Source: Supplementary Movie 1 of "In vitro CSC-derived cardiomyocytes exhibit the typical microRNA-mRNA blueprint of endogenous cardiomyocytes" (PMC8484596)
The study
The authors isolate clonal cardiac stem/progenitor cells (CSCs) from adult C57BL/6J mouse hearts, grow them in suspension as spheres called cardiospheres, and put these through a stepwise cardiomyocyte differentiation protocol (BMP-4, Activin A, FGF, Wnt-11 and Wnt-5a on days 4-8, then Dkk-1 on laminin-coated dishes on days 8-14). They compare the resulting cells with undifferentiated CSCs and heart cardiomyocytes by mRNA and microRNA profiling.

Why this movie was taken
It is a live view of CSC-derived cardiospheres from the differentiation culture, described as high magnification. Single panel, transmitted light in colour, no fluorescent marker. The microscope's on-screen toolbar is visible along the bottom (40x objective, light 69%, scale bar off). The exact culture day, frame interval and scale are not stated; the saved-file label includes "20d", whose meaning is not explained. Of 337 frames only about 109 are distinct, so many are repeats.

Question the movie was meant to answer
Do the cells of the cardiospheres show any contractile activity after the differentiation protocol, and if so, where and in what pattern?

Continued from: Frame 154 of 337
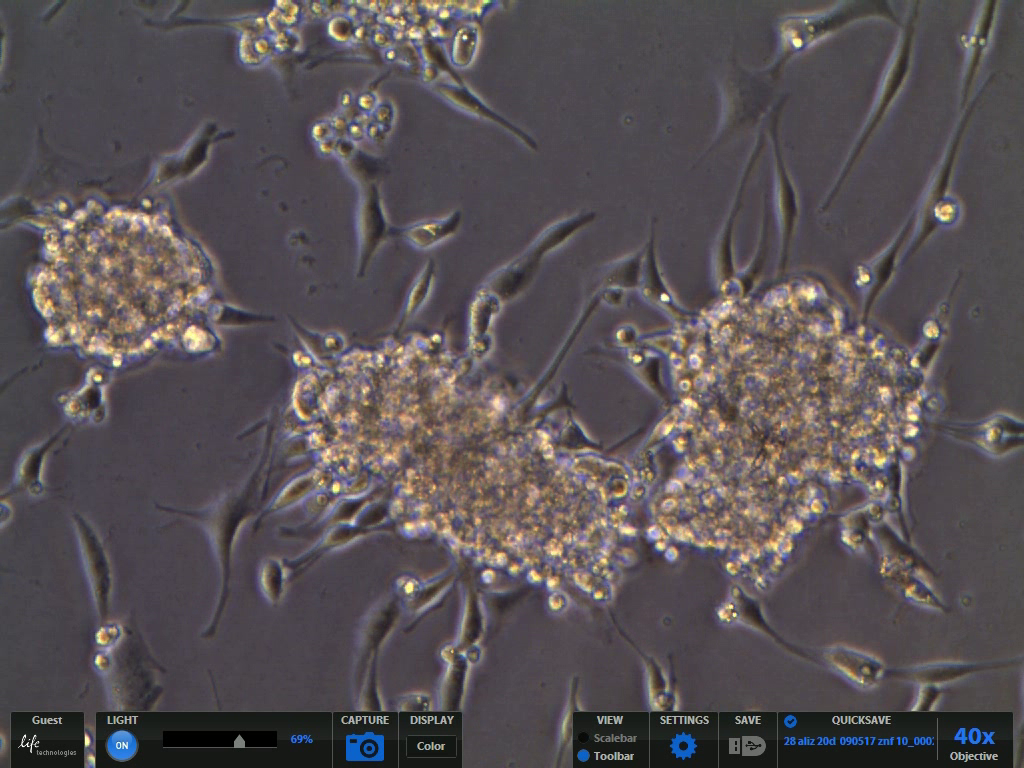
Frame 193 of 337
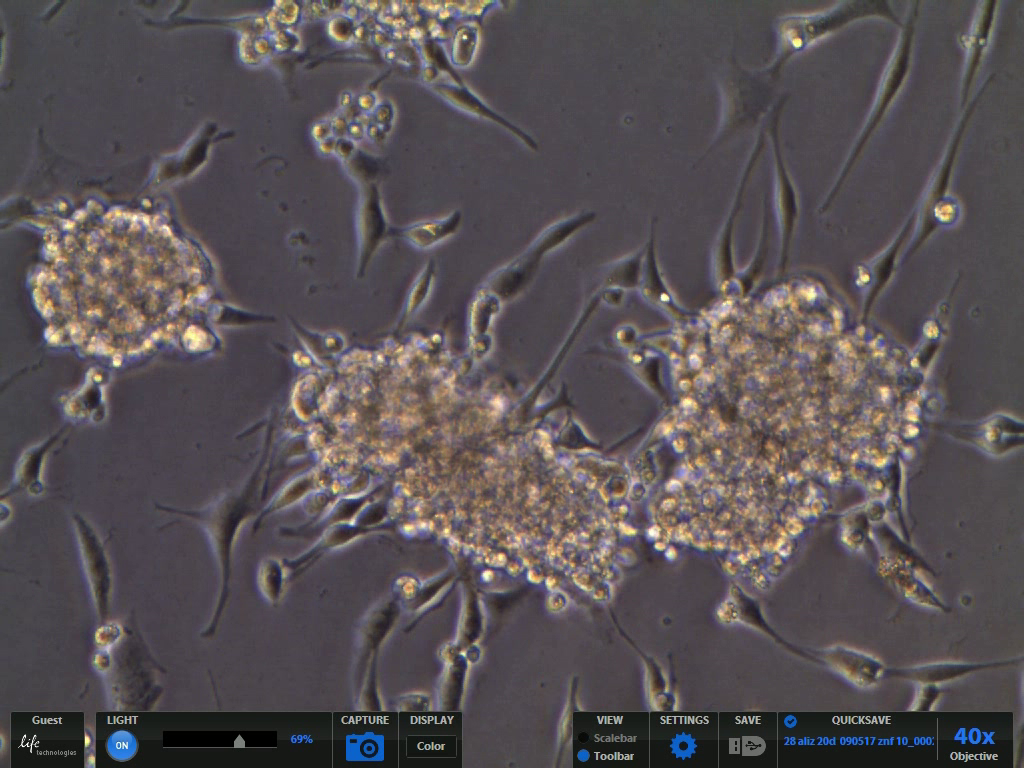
The left-hand large cardiosphere again looks altered at the margin facing its neighbour, but the change is shared with cells outside it. The swollen, elongated cell keeps its rounded arc before the last step, then looks flatter and less distinct in the current frame. In that step the long process above, the branched cell on the aggregate's far side and isolated outgrowth cells on both sides of the culture all shift the same way. A group of cardiomyocyte-like cells pulling behind this margin could stretch what is attached to it, but could not displace those isolated cells.

The same deformation seen at frame 65 therefore recurs with the same companions, which points to a recurring shake and slight focus change, with no need for a local twitch. The right-hand aggregate's dark branched feature fades in step, for what is probably the same reason, so shared excitation is not indicated.

The smallest sphere moves only slightly and with its neighbours; it was likewise carried with them around frames 172-180. No sphere has yet moved relative to the culture around it.

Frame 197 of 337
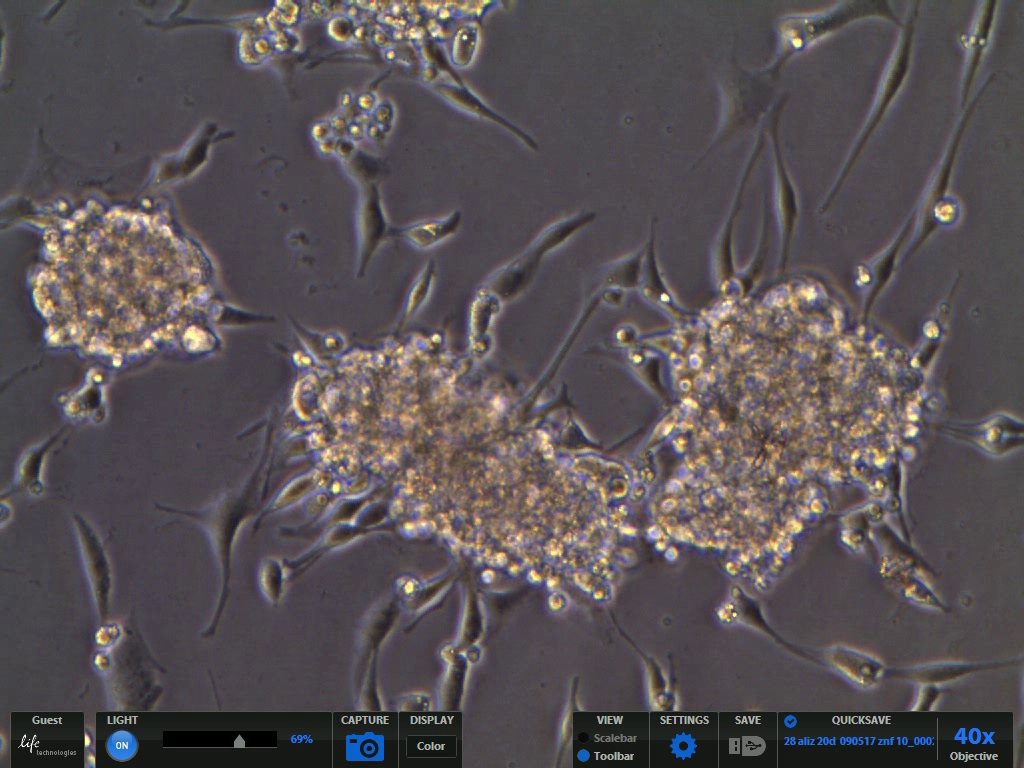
The left-hand large cardiosphere's margin regains its form, as relaxation after a twitch would predict, but the outgrowth cells return with it. The swollen cell stays indistinct through frame 196, then shows its arc again at the current frame. In the same step the long process above, the branched cell and isolated cells on both sides of the culture swing back by similar or larger distances. Calcium reuptake and elastic recoil act only on tissue that was loaded, so they cannot account for cells lying free of the aggregate.

The dark branched feature in the right-hand aggregate regains contrast at the same step. Both large aggregates and the free cells around them thus report one common disturbance, probably mechanical or from the camera, and not excitation crossing the gap.

The smallest sphere keeps its outline and moves slightly with its neighbours. No whole-sphere beat is visible, and any contraction must be weaker than the shake that it would have to stand out from.

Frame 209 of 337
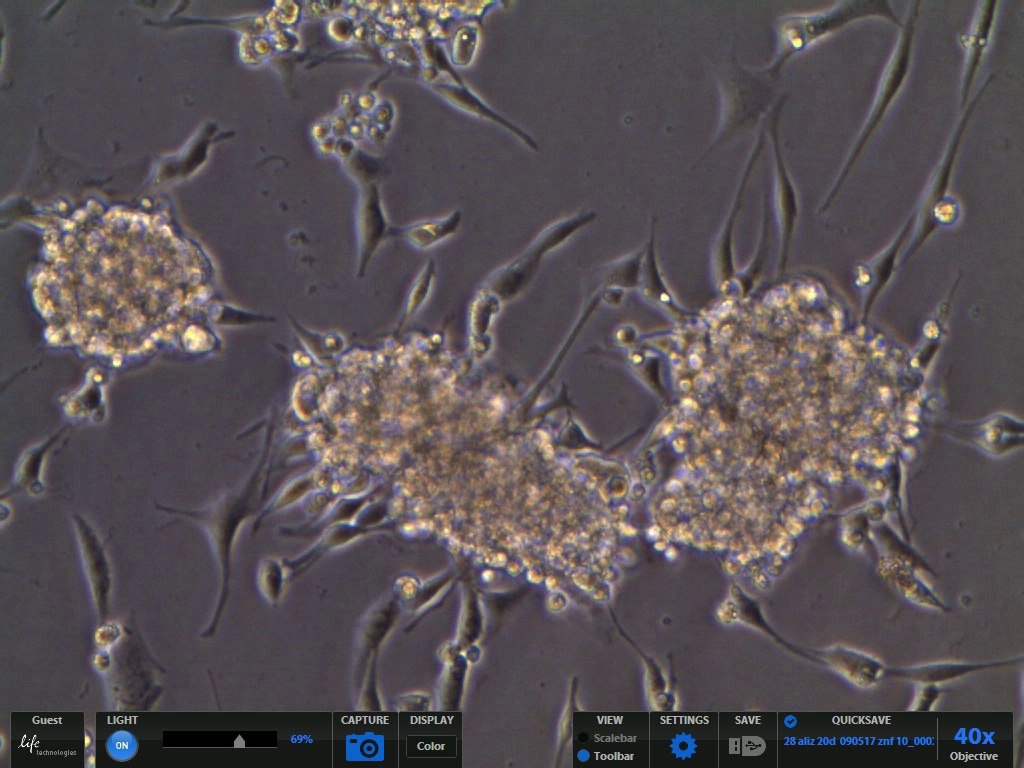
The left-hand large cardiosphere's margin facing its neighbour alters a third time, once more with the cells around it. The swollen cell keeps its rounded arc until the last step, then looks flatter and less distinct. The long process above shifts in that step, and the branched cell and the spindle cells below shift even more, as does an isolated cell well away from the aggregate. The displacement grows toward the lower outgrowth and away from the margin, the reverse of a pull that starts inside the aggregate and fades with distance.

A small, fixed group of cardiomyocyte-like cells is therefore not needed to explain why the change keeps its form. The same refractile cell will look the same each time the same disturbance reaches it. The two recent onsets are 16 frames apart, but earlier ones came at quite different intervals, so they do not make a rhythm.

The right-hand aggregate's branched feature fades without its margin shifting, and the smallest sphere keeps its outline, so neither shared excitation nor a whole-culture beat is shown.

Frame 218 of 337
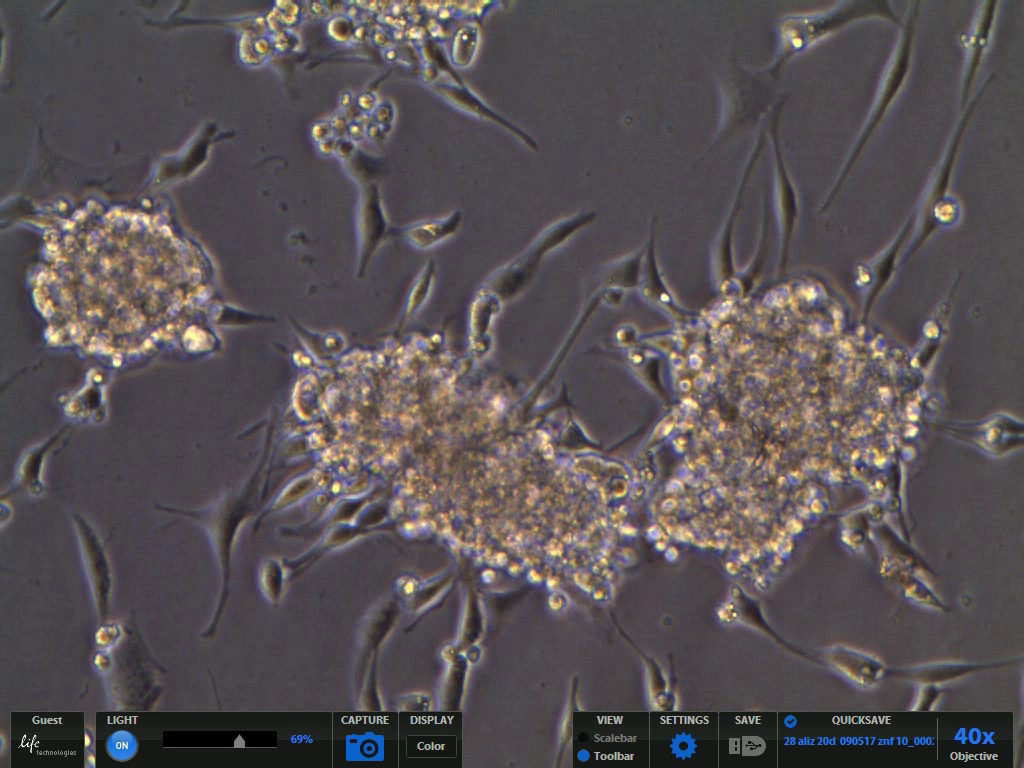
The cardiospheres show no new contraction over this interval. In the left-hand large aggregate, the swollen cell stays soft until frame 217 and regains a crisp outline at the current frame. The long process, the branched outgrowth cell and isolated cells on both sides of the culture have moved back by the current frame too. Relaxing cardiomyocyte-like cells would let the margin recoil against its attachments; here the attachments and the unattached cells return together, so this recovery is not evidence of relaxation.

The dark branched feature in the right-hand aggregate regains contrast in the same place, and texture sharpens inside the other spheres, which suits the end of a common disturbance better than shared excitation.

The smallest sphere keeps its shape, with its free margin and anchored process shifting alike. Any contractile cells are probably resting, or shortening too weakly to move the surrounding mass.

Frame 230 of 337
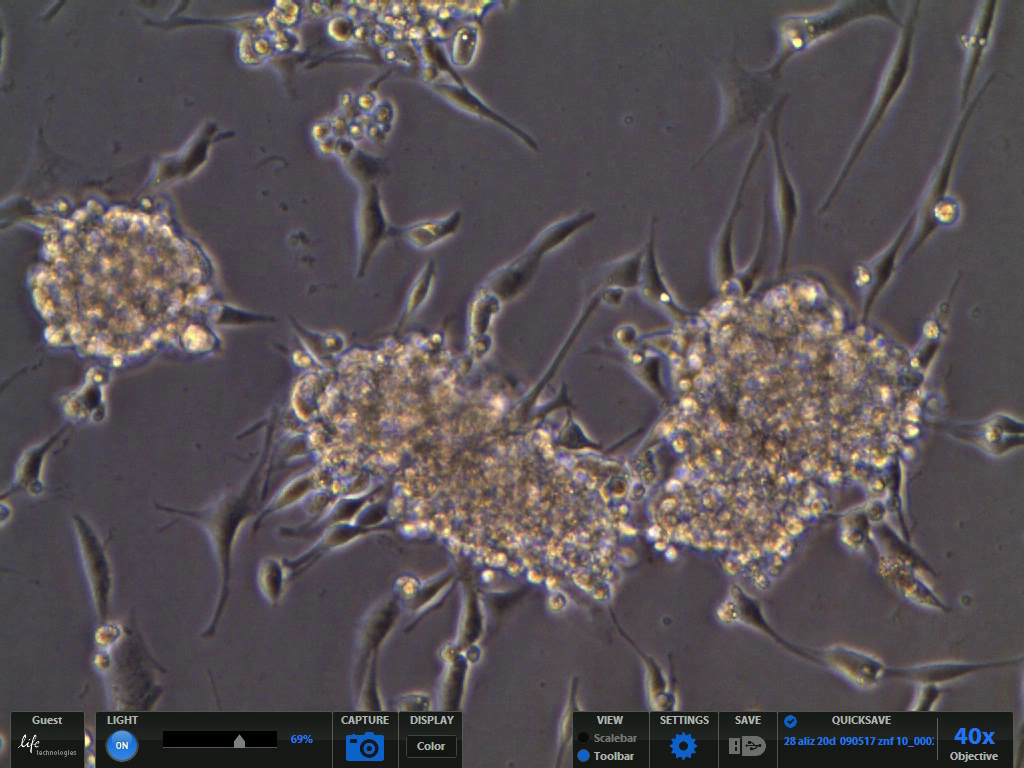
The left-hand large cardiosphere again changes at the margin facing its neighbour, and again the change extends beyond it. The swollen cell keeps its rounded arc through frame 229 and becomes flatter and less distinct only in the current frame, when the small cells bridging the gap also change their bright rims. The long process above and the branched outgrowth cell shift in the same step, and the isolated cell beyond the right-hand aggregate shifts much further.

If cardiomyocyte-like cells were shortening here, movement should be greatest near them and pass only through attached neighbours. An unattached cell moving more than the supposed source rules against that. Slight displacement and refocusing of the field is the simpler reading, and the abrupt onset gives no sign of a held, shortened state.

The right-hand aggregate's branched feature fades without its margin being drawn in, and the smallest sphere keeps its shape relative to its neighbours, so no shared beat is shown.

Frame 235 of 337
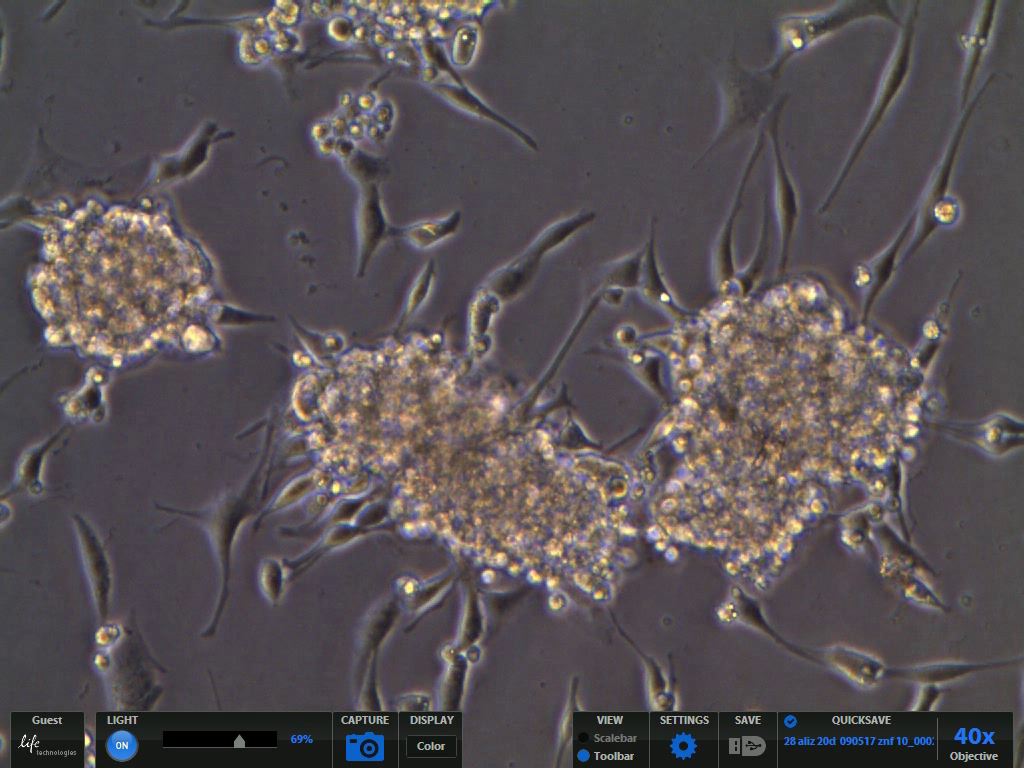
The left-hand large cardiosphere's margin facing its neighbour recovers its earlier form at the current frame, together with the culture around it. The swollen cell stays flat and indistinct through frame 234, because the same picture is held, and then shows its rounded arc. The long process above, the branched outgrowth cell and isolated cells on both sides of the culture return in the same step.

Relaxation of cardiomyocyte-like cells would look different. As calcium is pumped back into the sarcoplasmic reticulum and cross-bridges detach, the loaded margin and its attachments would recoil, while free cells stayed still. The cells that move here include many that carry no load from this aggregate, so the recovery gives no proof of force. The length of the flattened phase says nothing about the duration of a contraction either.

The right-hand aggregate's branched feature also regains contrast without its margin shifting. The smallest sphere keeps its outline, so neither shared excitation nor whole-sphere beating is shown.

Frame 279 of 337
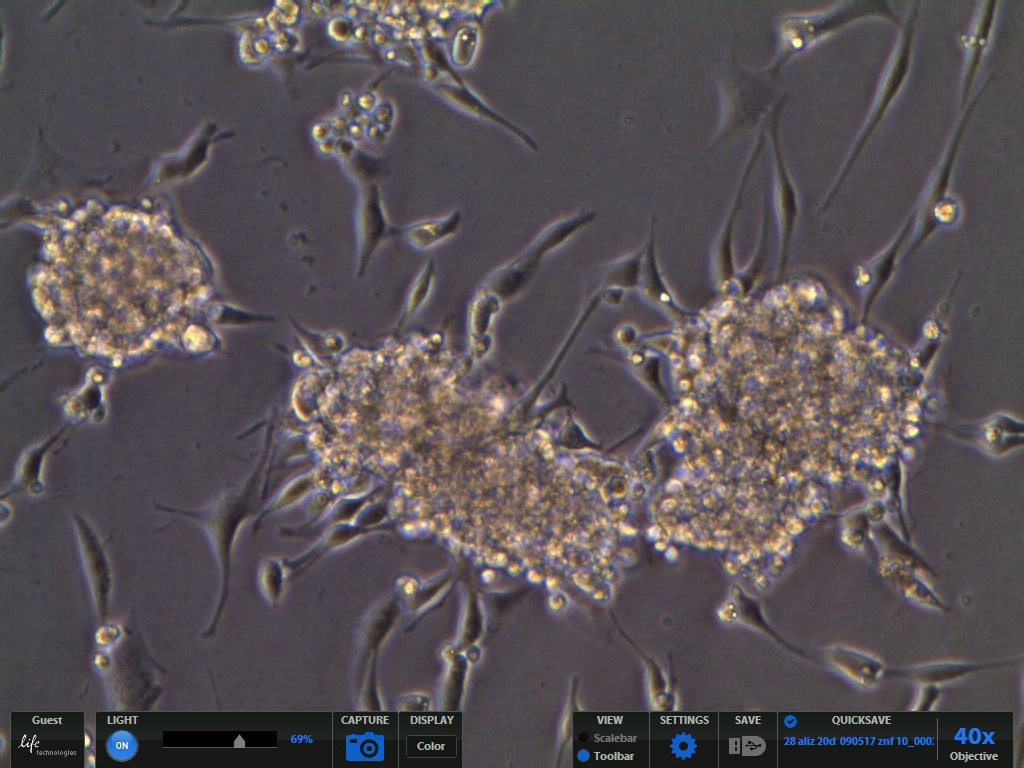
The cardiospheres show no contraction relative to their surroundings over this interval. The large aggregates and the outgrowth level with them are carried sideways around frames 249-251, and the smallest sphere with its own neighbours just afterwards, at 252-256; all return. At the current frame, the swollen cell facing the gap is flatter and less distinct once more, and the isolated cell beyond the right-hand aggregate shifts in the same step. Shortening behind this margin should load the attached process first, yet the process moves less than that free cell.

The flattenings so far fall at uneven intervals, so they do not suit a pacemaker-driven beat. The shift from the large aggregates to the smallest sphere should not be read as conduction between them either, because unconnected cells take part.

The right-hand aggregate's branched feature fades without its margin being drawn in. The outgrowth cells do not visibly migrate. Any contractile cells here are probably few, weak or silent; no whole-sphere or shared beat is visible.

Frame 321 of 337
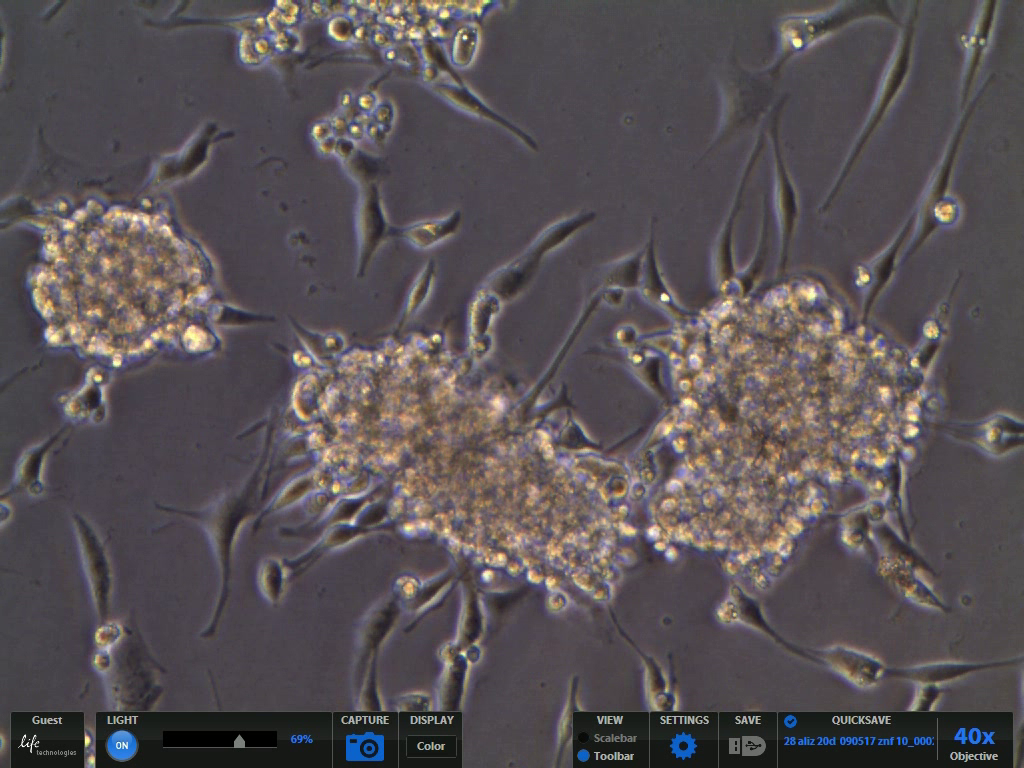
The cardiospheres end this interval mechanically quiet, with no shortening of their own. In the left-hand large aggregate, the swollen cell facing the gap regains a clear arc, softens around frames 304-307 as the surrounding outgrowth shifts too, then softens slightly again in the current frame. In this last step the outgrowth cells beyond the aggregates move several times further than the swollen cell or the long process. Force made inside the aggregate should fade with distance through its attachments; here movement is largest in cells that have none.

The smallest sphere keeps its shape, with its free margin, its anchored process and the spindle cells beside it changing place only together. It has done the same at each earlier shift, so neither it nor the large aggregate offers positive evidence of a beat.

The spindle cells stay spread and attached without visible migration. If cardiomyocyte-like cells are present, they are probably silent, or have too little organised sarcomere or coupling to deform the packed mass; brief or very small twitches could still be missed.

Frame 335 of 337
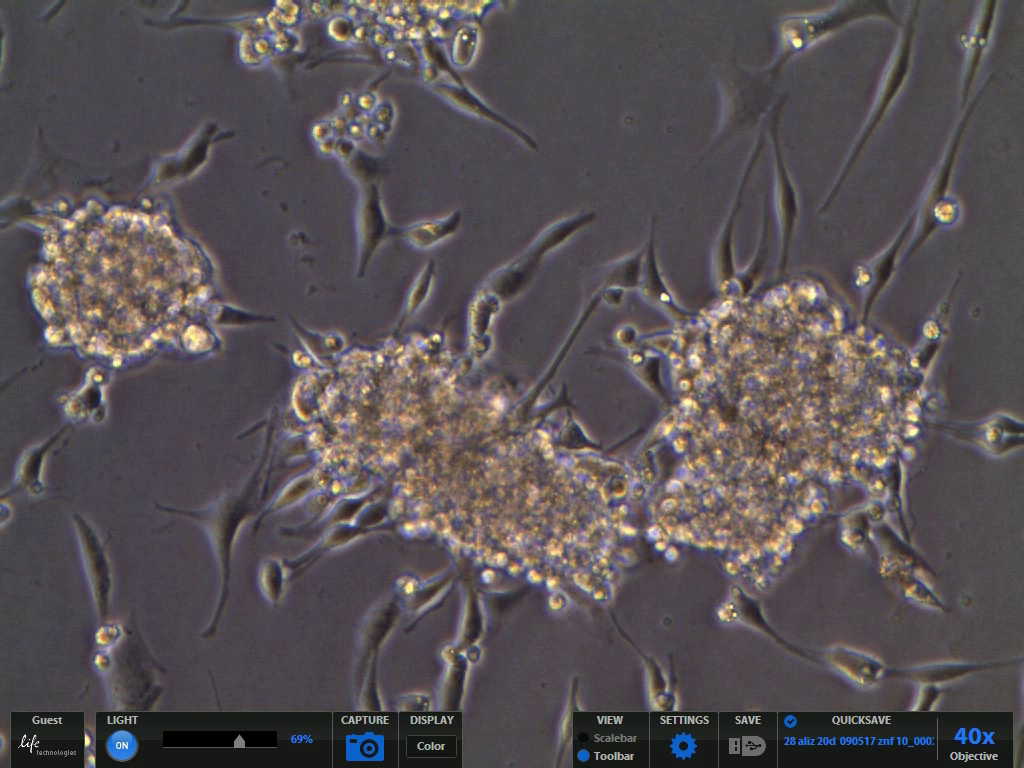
The cardiospheres finish the movie without any contraction that stands out from the movement of the whole culture. The packed cells of the left-hand large aggregate become crisper partway through, but its margin, the swollen cell facing the gap, the bridging cells and the long process keep their arrangement. Shortening would have to load these attachments, so the change carries no sign of force. The smallest sphere keeps its shape, and its small final shift is matched by its process and by the spindle cells beside it. The outgrowth cells stay spread without migrating.

Across the movie, each sphere has moved only when unconnected cells level with it moved as well, at uneven intervals. Weak contraction of a few cells remains possible, but the recording gives no positive sign of it, and neither a rhythm nor shared beating is shown. The differentiated cells may be few, electrically quiet or still short of organised sarcomeres, and repeated frames could hide brief twitches. Calcium imaging, sarcomere staining or a faster, steadier recording would be needed to tell these apart.

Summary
Cardiospheres are packed masses of adult mouse cardiac progenitors pushed toward a cardiomyocyte fate. At frame 1 they are attached, with spindle-shaped and branched cells spread around them. A differentiated cardiomyocyte would shorten when calcium activates its sarcomeres. Gap junctions would pass the excitation on, while adhesions and compliant neighbours would resist and then recoil.

The smallest sphere's free margin shifts slightly outward at frame 40, back at 47, outward at 56 and back at 59, and again around 83-85, 172-180 and 252-256. Its anchored process and unconnected spindle cells level with it shift by similar amounts each time it was compared (38-59). The left-hand large aggregate's margin facing its neighbour looks flattened at frames 65, 193, 209 and 230, and recovers at 67, 197, 218 and 235. Isolated cells on either side shift in the same steps, often further. These movements span the culture in strips, come at uneven intervals and are under 1% of a sphere's width. They are probably a shake recorded row by row, with slight focus change. Outgrowth cells did not visibly migrate.

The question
The authors describe this as a beating cardiosphere, but this recording gives no positive evidence of contraction. Once the movement shared with outside cells is removed, the rim of each large aggregate and of the smallest sphere stays still to within about 0.1% of its radius. A uniform shortening of about 0.3% of the smallest sphere's radius would have been detected. No whole-sphere beat, local twitch, synchrony or rhythm is shown. This does not prove that the cells cannot contract. Only about 105 distinct pictures are present, each usually held for several frames, and a brief twitch, a very weak one, or one confined to a few buried cells could be missed. A beat that coincided with the shake could also be hidden. A faster, steadier recording with calcium imaging would settle it.

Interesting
Spindle-shaped and branched cells surround the spheres and contact their rims (all frames). They could be migrating progenitors or cells turning fibroblast- or smooth-muscle-like, so the clone may give mixed fates. Their presence is certain, their identity unknown. Staining for troponin T, vimentin and smooth-muscle actin, with longer time-lapse, would test this.

Grape-like clusters of bright round bodies sit above and on a spindle cell between the spheres, and round cells line the rims (frames 1-335). They could be dying cells, loosely attached survivors or dividing cells. I am fairly unsure which; annexin V, cleaved caspase-3 and phospho-histone H3 would separate them.

An outgrowth cell beside the right-hand aggregate is packed with coarse granules, unlike most of its neighbours. It may have engulfed debris, or be accumulating lipid or lysosomes under stress. The granules are clear, their cause a guess. Lipid and lysosome dyes, plus feeding labelled apoptotic cells, would distinguish these.

